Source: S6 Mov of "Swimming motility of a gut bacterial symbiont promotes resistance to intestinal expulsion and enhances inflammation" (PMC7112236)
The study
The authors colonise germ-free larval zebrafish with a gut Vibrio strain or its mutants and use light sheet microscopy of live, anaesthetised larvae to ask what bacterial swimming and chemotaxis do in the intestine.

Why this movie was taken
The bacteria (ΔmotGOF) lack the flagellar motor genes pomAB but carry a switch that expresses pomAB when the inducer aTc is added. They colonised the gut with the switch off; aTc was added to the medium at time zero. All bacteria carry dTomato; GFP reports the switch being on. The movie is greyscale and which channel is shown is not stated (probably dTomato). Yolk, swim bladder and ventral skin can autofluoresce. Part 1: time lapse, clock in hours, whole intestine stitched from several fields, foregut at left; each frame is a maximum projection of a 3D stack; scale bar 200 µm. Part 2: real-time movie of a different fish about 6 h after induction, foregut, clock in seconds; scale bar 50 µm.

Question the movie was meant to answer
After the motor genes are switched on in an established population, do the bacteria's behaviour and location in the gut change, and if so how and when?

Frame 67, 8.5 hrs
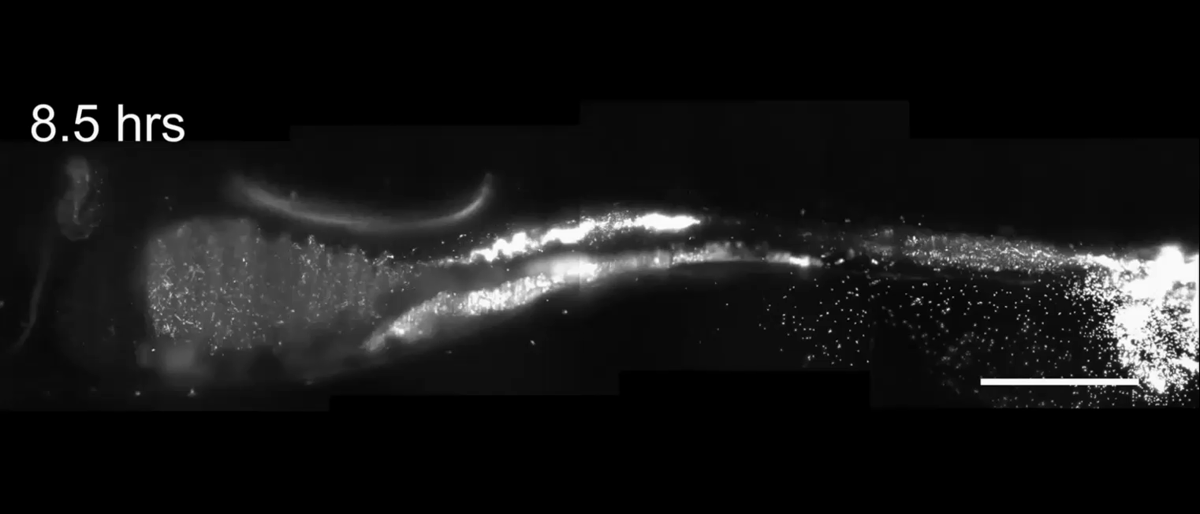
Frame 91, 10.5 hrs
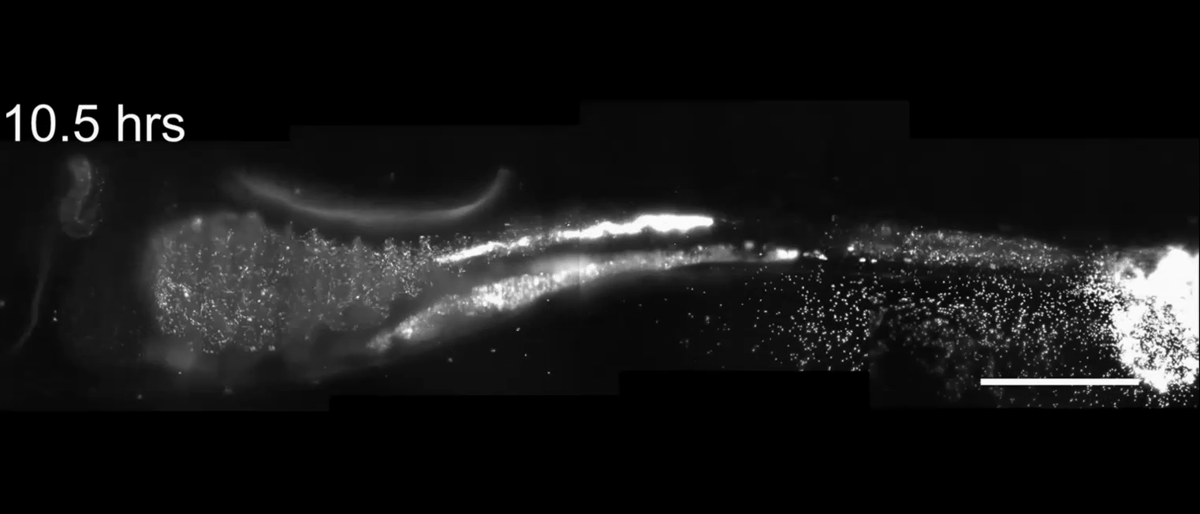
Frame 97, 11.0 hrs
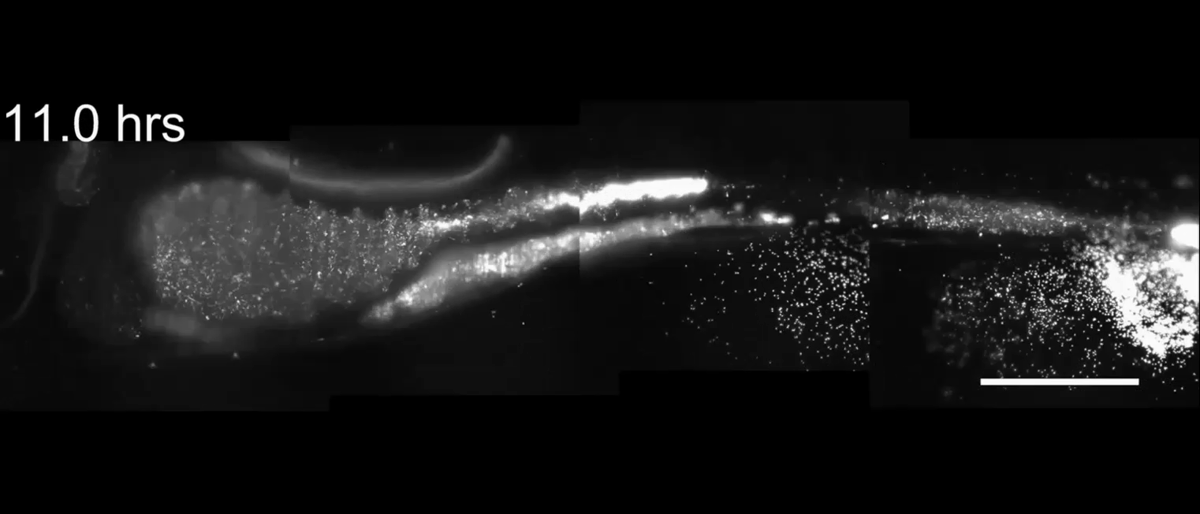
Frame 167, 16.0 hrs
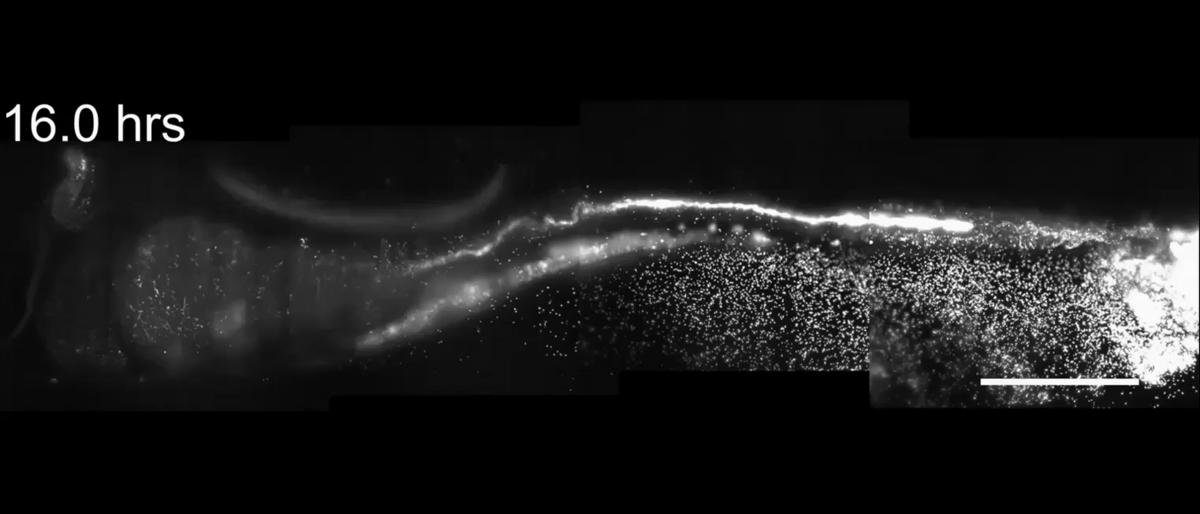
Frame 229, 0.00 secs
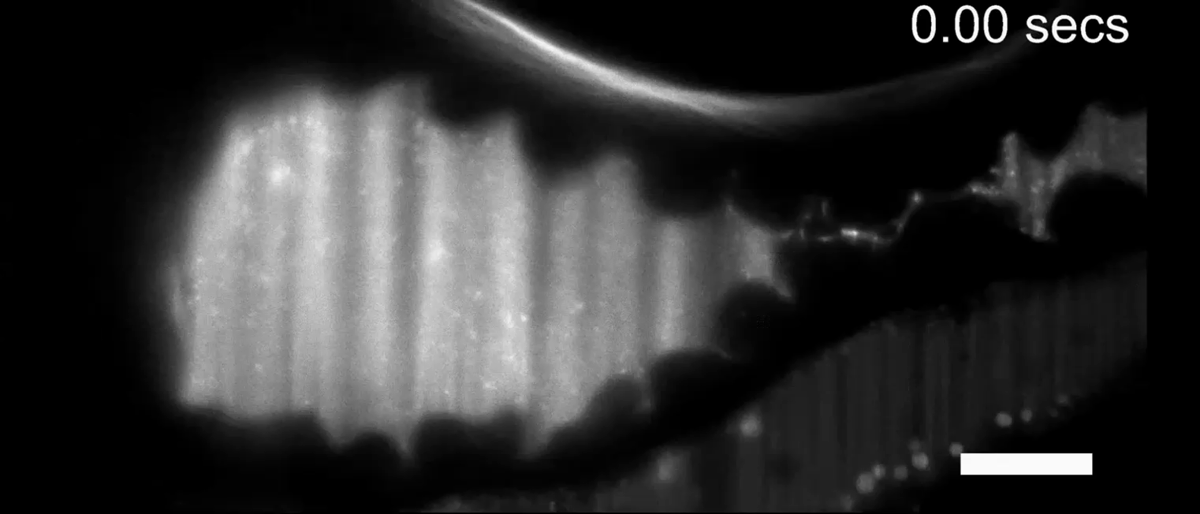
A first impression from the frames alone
The packed population is lost in a burst, then a thick buckled strand re-forms within about an hour. Seen: the midgut mass jumps into the hindgut by 12.5 h. At 13 h only a thin thread joins the vent mass. By 14 h a thicker strand with sharp bends runs from midgut to hindgut, and by 16 h a dense cord fills much of the midgut. Inference: one hour seems too short for division alone to rebuild this much bright material. The cord may instead come from folding or recoil of a drawn-out mucus thread, backflow from the vent, or capture of dispersed cells. The bends suggest compression along the gut axis. Motor induction evidently does not stop aggregates from forming again.

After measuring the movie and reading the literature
Gut bacteria expelled, then a strand re-forms
In one young fish, a packed mass of gut bacteria moved into the hindgut and was mostly lost about 12.5 to 13 hours after the signal to restore swimming was given, and a bent cord of bacteria re-formed within about an hour, in a way that known growth plus movement of material along the gut can explain.

The cause of this event cannot be tested here: mucus is unstained, the switch reporter is not shown, and images are half an hour apart. What follows is one event in one fish.

The observation holds. Between 12.0 and 12.5 h the packed bacterial mass moved about 0.35 mm into the hindgut. By 13.0 h much of the strand signal was gone: 75% by the first measure, 38-78% when I varied background and threshold in 12 ways. It then rose 1.6-3.0 fold by 14.0 h, going up in both half hours in all 12 settings. At 14.0 h the cord was folded and half an hour later nearly straight. Saturation and dimming both work against seeing a rise. The apparent second loss at 15.0 h is a tile cut and I discard it.

Is an hour too short for division? Not clearly. The paper's growth rate allows 1.65-3.0 fold per hour (conversion mine), and no setting exceeds this. Against growth alone, 3 of 12 settings exceed its upper limit in the half hour 13.5-14.0 h. The pattern in space is clearer. Within one scan tile, the midgut gained 2.9-16.9 fold in half an hour, above the growth limit in 12 of 12 settings, while the hindgut lost signal in 12 of 12. So material was probably moved into the midgut. Yet the hindgut loss covers only 17-58% of that gain; the rest needs growth, foregut cells, the vent mass, or an under-count in the single 13.0 h image. I favour expulsion by the gut, then movement, packing and growth of remnants, at about 70%. Peristalsis and mucus are inferred.

The cord twice before reached the hindgut and was back 30 min later. An elastic strand or ordinary back-and-forth flow would both do this.

Of six other fish in three movies, none shows the whole sequence. One non-motile fish collapses but re-forms no cord in the next two hours; one motility-off fish has a wavy cord tied to the vent mass. The rest were only sampled by eye.

The source paper already describes packing, collapse and regrowth in the uninduced mutants, and an earlier paper does so for Aeromonas. For this movie it reports only foregut occupation, and Figs 5 and 7, which use the same strain, do not show this event. What is new is small: one fish in which the population still collapsed and re-formed a cord 12-14 h after induction. Whether the cord's cells had switched on their motors is unknown.

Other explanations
(a) Recoil or shortening of the drawn-out thread with no added signal: ~8%. For: fold at 14.0 h; hindgut loss could supply 17-58% of the midgut gain; two earlier returns. Against: total signal rises in 12 of 12 settings in both half hours. As one contributor it is quite possible. (b) Backflow from the vent mass: ~10%. For: cord joined to it; the part of the gain not covered by the hindgut needs a source. Against: saturated vent area rose 0.24 to 0.37 from 13 to 15 h, but it is clipped and cropped, so this is a weak test. (c) Capture or supply of foregut cells: contributor, not separable. Bulb specks fall 195 to 157 (13-14 h) and 79 at 16 h, yet bulb dimming (66.6 to 46.8) matches bleaching of yolk and swim bladder. (d) Under-count at 13.0 h or stitching artefact explaining the fast rise: ~10%. For: one image, seam cut proven at 15.0 h. Against: the rise continues at 13.5-14.0 h in 12 of 12 settings. (e) Growth-driven buckling of a confined cable: ~2% as main cause; the fold flattens within 30 min. Probabilities are judgement.

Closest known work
Nearest: PMC7112236 (source, opened): the same packing, collapse and regrowth in uninduced mutants. Left as new: one fish doing this after motor induction, with a bent cord. PMC4961409 (opened, passages): Aeromonas collapses >10-fold within an hour, linked to gut motility, regrowth 0.74±0.1/h; other species, no cord. PMC8514234 (opened, passages): gut aggregates as living gels with growth, merging, expulsion; no strand recoil or buckling in the passages. PMC9060506 (opened, passages): mucus strands recoil in pig airways; mechanical analogy only. PMC13229379 (opened, passages): Vibrio and Enterobacter organisation with feeding; no cord in passages. PMC6815146: not in the open collection, known only from the citation in a check. Two searches for bacterial cables in polymers returned nothing relevant; this is not proof of absence.

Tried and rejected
Path length over chord for bends: first version followed grid steps, second gave impossible ratios (1.25-2.06); dropped for sideways scatter. The single '13x' gain of segment x=780-866 from a check: replaced, since its ratio runs from 7 to meaningless thousands as the 13.0 h signal falls near zero at high thresholds; the whole midgut tile is used instead. 'Three quarters lost': widened after a check. Front-end detection failed at 4.0 h and jumped to 1098 at 8.5 h. Strand sums before 8 h may include yolk (registration offsets up to 20 px). Bulb dimming as cell loss: rejected, yolk and swim bladder dim alike. The 15.0 h dip as second expulsion: rejected, tile cut.

